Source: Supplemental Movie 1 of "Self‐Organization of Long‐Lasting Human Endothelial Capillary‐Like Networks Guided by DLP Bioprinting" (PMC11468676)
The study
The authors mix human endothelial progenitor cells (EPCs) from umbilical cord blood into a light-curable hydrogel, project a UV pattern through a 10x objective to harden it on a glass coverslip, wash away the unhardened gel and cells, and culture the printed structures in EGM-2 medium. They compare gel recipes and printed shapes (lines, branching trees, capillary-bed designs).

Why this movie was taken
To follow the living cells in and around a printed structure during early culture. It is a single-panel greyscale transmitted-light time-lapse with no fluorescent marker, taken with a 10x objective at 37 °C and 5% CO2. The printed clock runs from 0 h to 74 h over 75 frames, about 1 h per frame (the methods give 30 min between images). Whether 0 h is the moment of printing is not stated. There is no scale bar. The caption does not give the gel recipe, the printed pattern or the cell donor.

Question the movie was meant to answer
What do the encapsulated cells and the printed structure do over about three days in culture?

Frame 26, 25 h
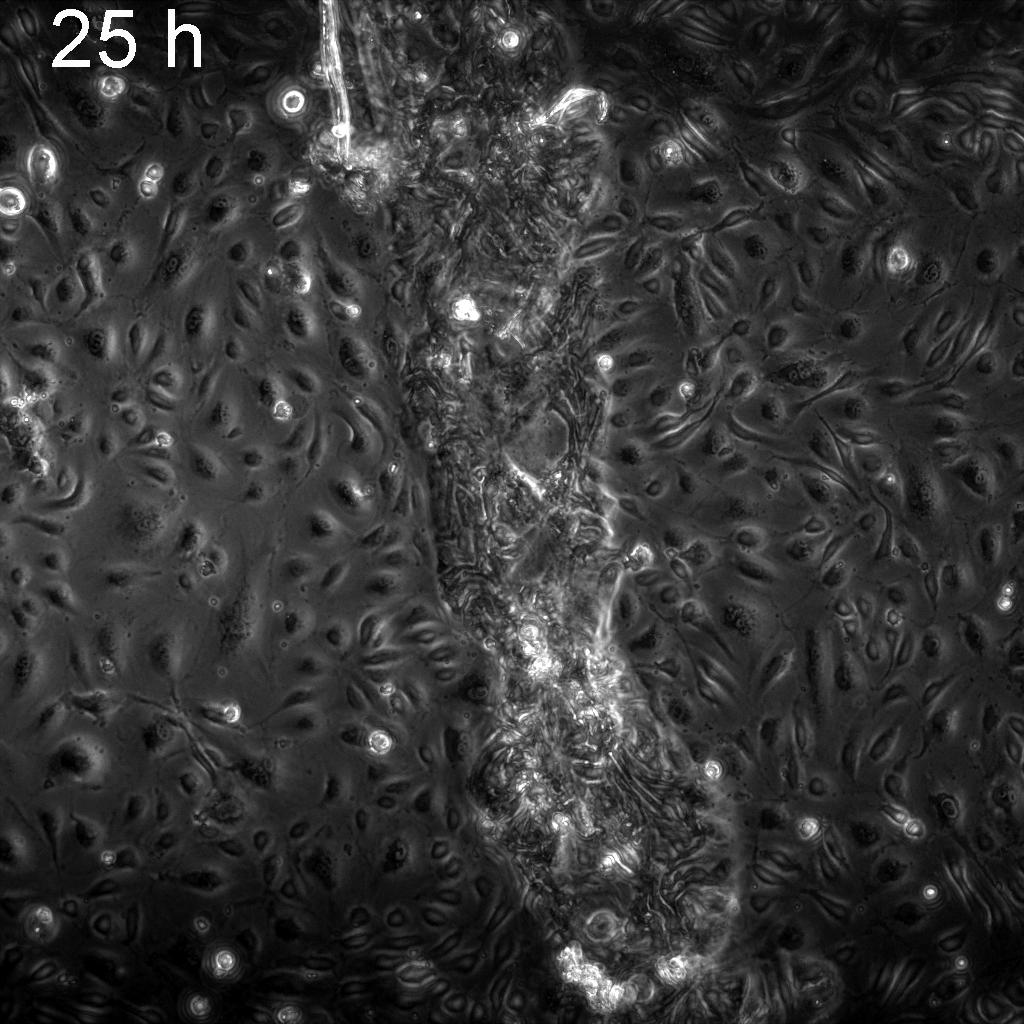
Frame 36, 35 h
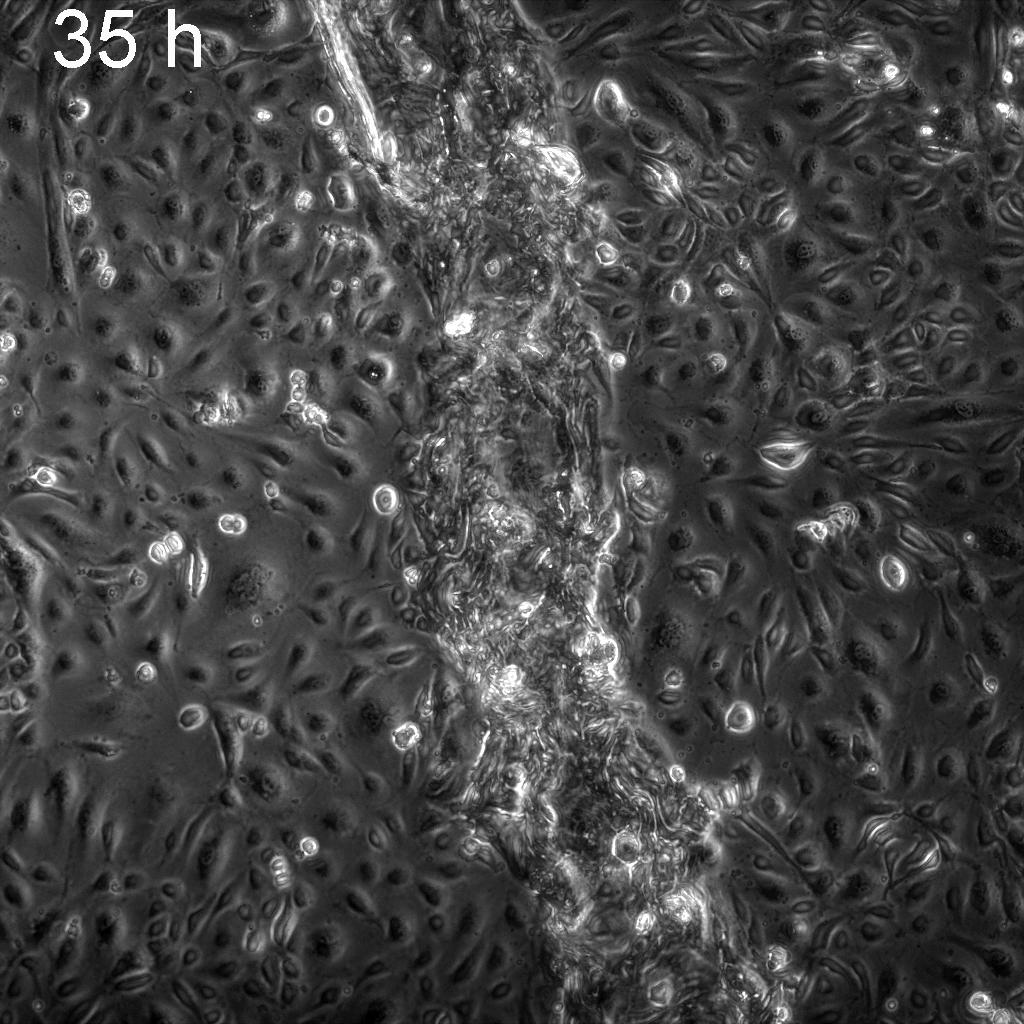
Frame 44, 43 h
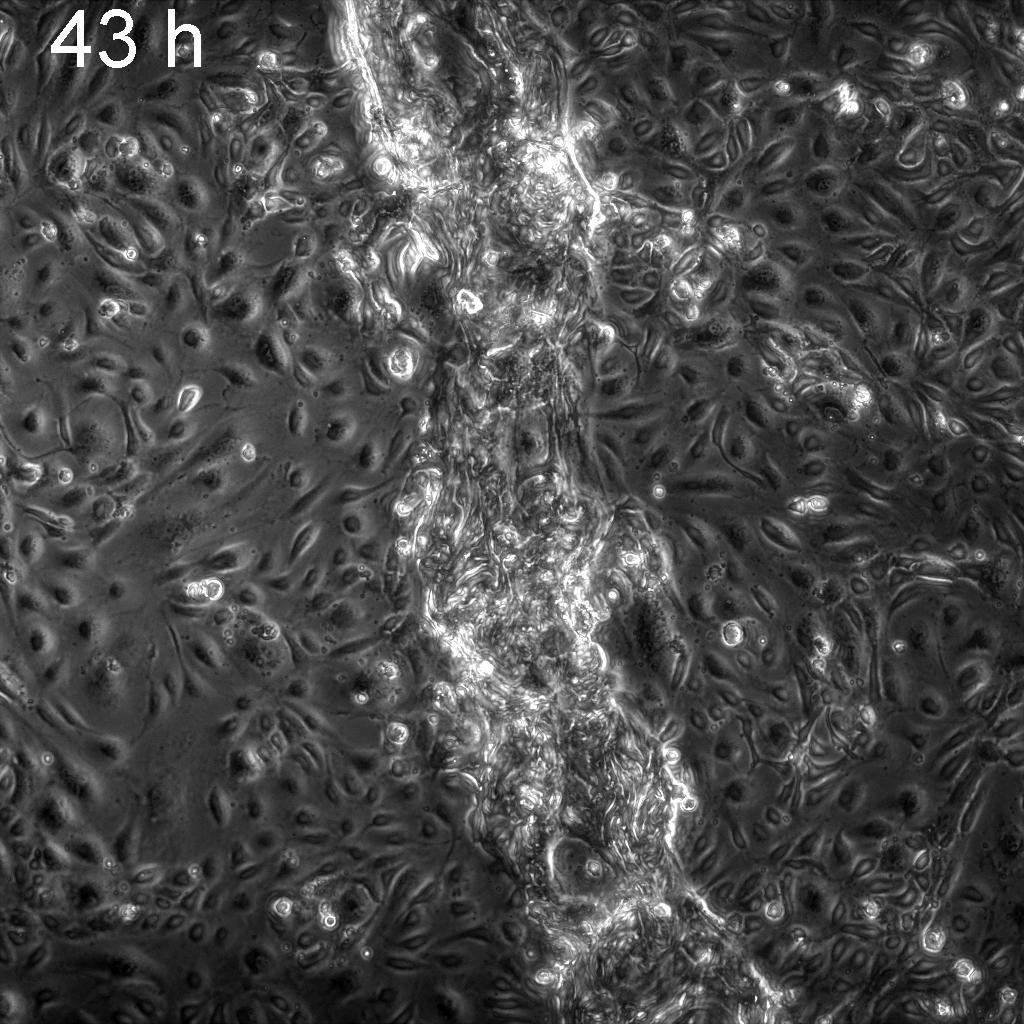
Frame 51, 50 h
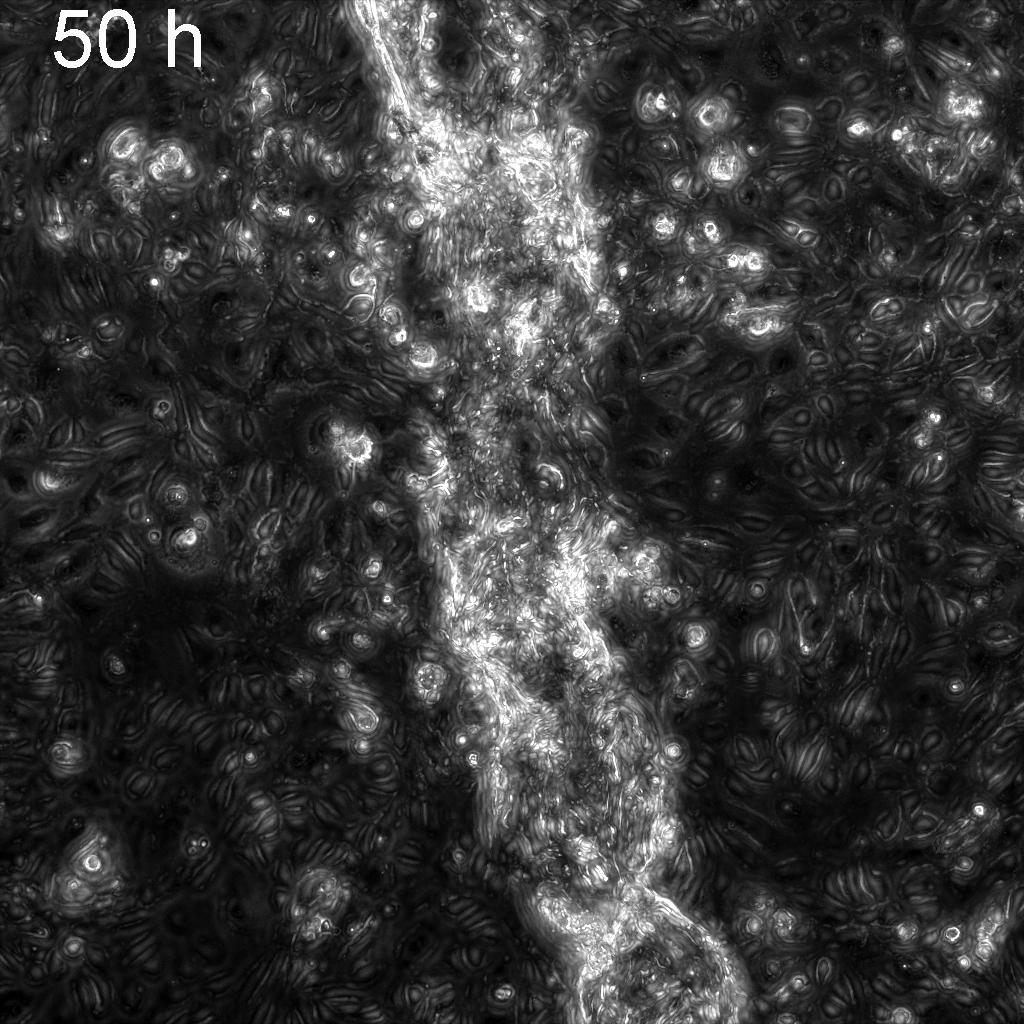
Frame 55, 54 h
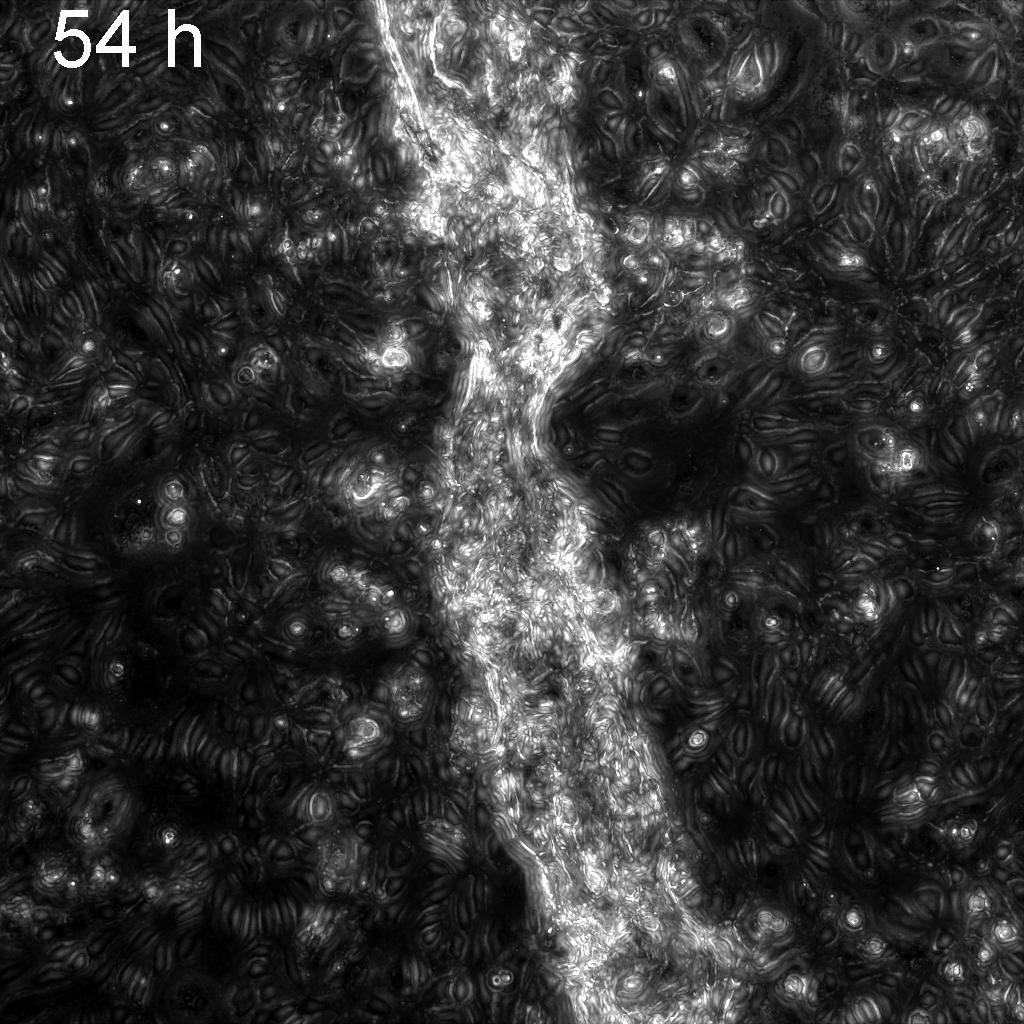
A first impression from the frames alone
The neck forms where the strip had been cell-poor and repeatedly opening about a day earlier. Seen: from about 18 h a paler, cell-poor patch bounded by lengthwise cells occupies the mid-strip. It partly refills by 35-40 h, and an oval opening appears in nearly the same stretch at 47-48 h. The notch and two-sided neck of 54-58 h then form there. The notes treat the patches as short-lived gaps and the neck as a late event, without linking their positions. Inference: the neck site may be set about 30 h ahead by locally thin gel or few cells, with the lengthwise flank cells acting as two cables that later close together. The failure would then be predictable rather than random.

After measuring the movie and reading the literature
Printed vessel strand narrows where it was emptiest
In one printed strand of human blood-vessel cells, the one place that pinched into a neck had been the strand's emptiest-looking spot for about a day, but a second pale spot in the same strand did not pinch and necks in a second movie showed no such warning.

The evidence against prediction comes first. This strand had two lasting pale patches mid-strip and only one became a neck. Early texture along the whole strip does not predict later width (r=-0.02 and 0.20). In the branching movie, neither of two necks examined showed a pale precursor; pale windows there stayed open or became lobes, though the measurement was weak. A positional match by chance would occur in about 10% of cases for the palest patch, or 20% for either patch.

The observation itself is sound. The field is steady to a few pixels. From frame 22 to 44 the palest point of the strip core stays in one box near x 535, y 425. It partly fills around frames 46-47 and opens again at frames 48-52. The width minimum then lies at y 405-448 in frames 52-57, before shifting upward. Tracing the neck tissue backward returns it near the patch with two tracker settings, and 37-69 px off with a third. The opening predates a focus change at frame 50, and the neck remains when sheet focus returns.

Motion gives a partial explanation. Tissue above and below the patch shortens with every setting tried. Tissue across the patch lengthens about 1.4-fold by frame 49 with two settings, but not with the smallest block. Landmarks above and below move apart. In the branching movie, tissue at both necks lengthened while the lobes beside them shortened. I read this as compacting clumps drawing out the bridge between them. But the patch that did not neck stretched more in the first 12 h, so stretching alone does not choose the site. It may have been supported by its side lobe; that is untested. Contraction, gel thickness and cell number are all unmeasured. An original printing defect is not shown: at 0-12 h the future neck held rounded cells.

The paper reports donor-dependent gel degradation and shows collapsed or uneven day-7 lines in Figs S1 and S2, without following any neck. It also says gel-poor patches in day-7 tubes did not collapse. The supplement identifies the movie as a 50 um line filmed from 24 h after printing. Necking from a defect in stretched tissue is already modelled in PMC13436786; the 2013 microtissue paper could not be opened. What remains new is one filmed history in a printed endothelial strand. Replicate lines with fluorescent gel and nuclei would be needed to learn whether neck sites can be foreseen.

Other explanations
1) Pre-set local weakness (thin gel or few cells), the first reader's view. For: the patch is the palest point for over 20 h, and stretching alone did not decide which patch necked. Against: at 0-12 h this stretch holds rounded cells and no unique gap; at frames 16-18 other minima were as deep; the second patch did not neck; day-7 gel-poor patches in the paper's Fig. 4B text did not collapse. Gel not imaged. 0.25.
2) Coincidence of position. For: chance 10-20%; whole-strip r about 0; 0 of 2 necks in Movie 2 had the precursor. Against: one continuous history patch-opening-notch at the same place. 0.18.
3) Side support: the second patch may have been held wide by its attached side lobe, while the first had none. Seen in a check, not tested. 0.05.
4) Focus artefact at frame 50. Against: opening precedes the step, and the neck is still there when sheet focus returns at frame 56. 0.02.

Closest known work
Nearest opened: PMC13436786 (passages), a model of stretched epithelia in which necks start at a defect; it also cites tissue failure by local thinning under cell contractility and hole formation with bridges that neck. Same: local weak spot, hole, neck. Differs: simulation, imposed stretch, epithelium. Left as new: one filmed example in a printed endothelial strand, with the site followed back about a day.
PMC3876233 (Wang 2013, necking of constrained microtissues): tried, not in the open collection; known only through that citation, so I cannot say whether it traced neck sites back in time.
PMC13511902 (opened, passages): review of post-printing failure including contraction; no neck-site history in the passages read.
PMC11468676 (source, opened): collapse noted, no site history.

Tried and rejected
Whole-strip texture as predictor: r=-0.02, 0.20. Early axial stretch as the marker of the neck: rejected, the non-necking patch stretched more by frame 34. Small-block tracking gives no net lengthening at the neck patch (0.91x). Movie 2 kymographs weak. Threshold width maps unreliable early and beside lobes. First long script printed nothing, rerun in checks. Searches found no endothelial-strand precedent.

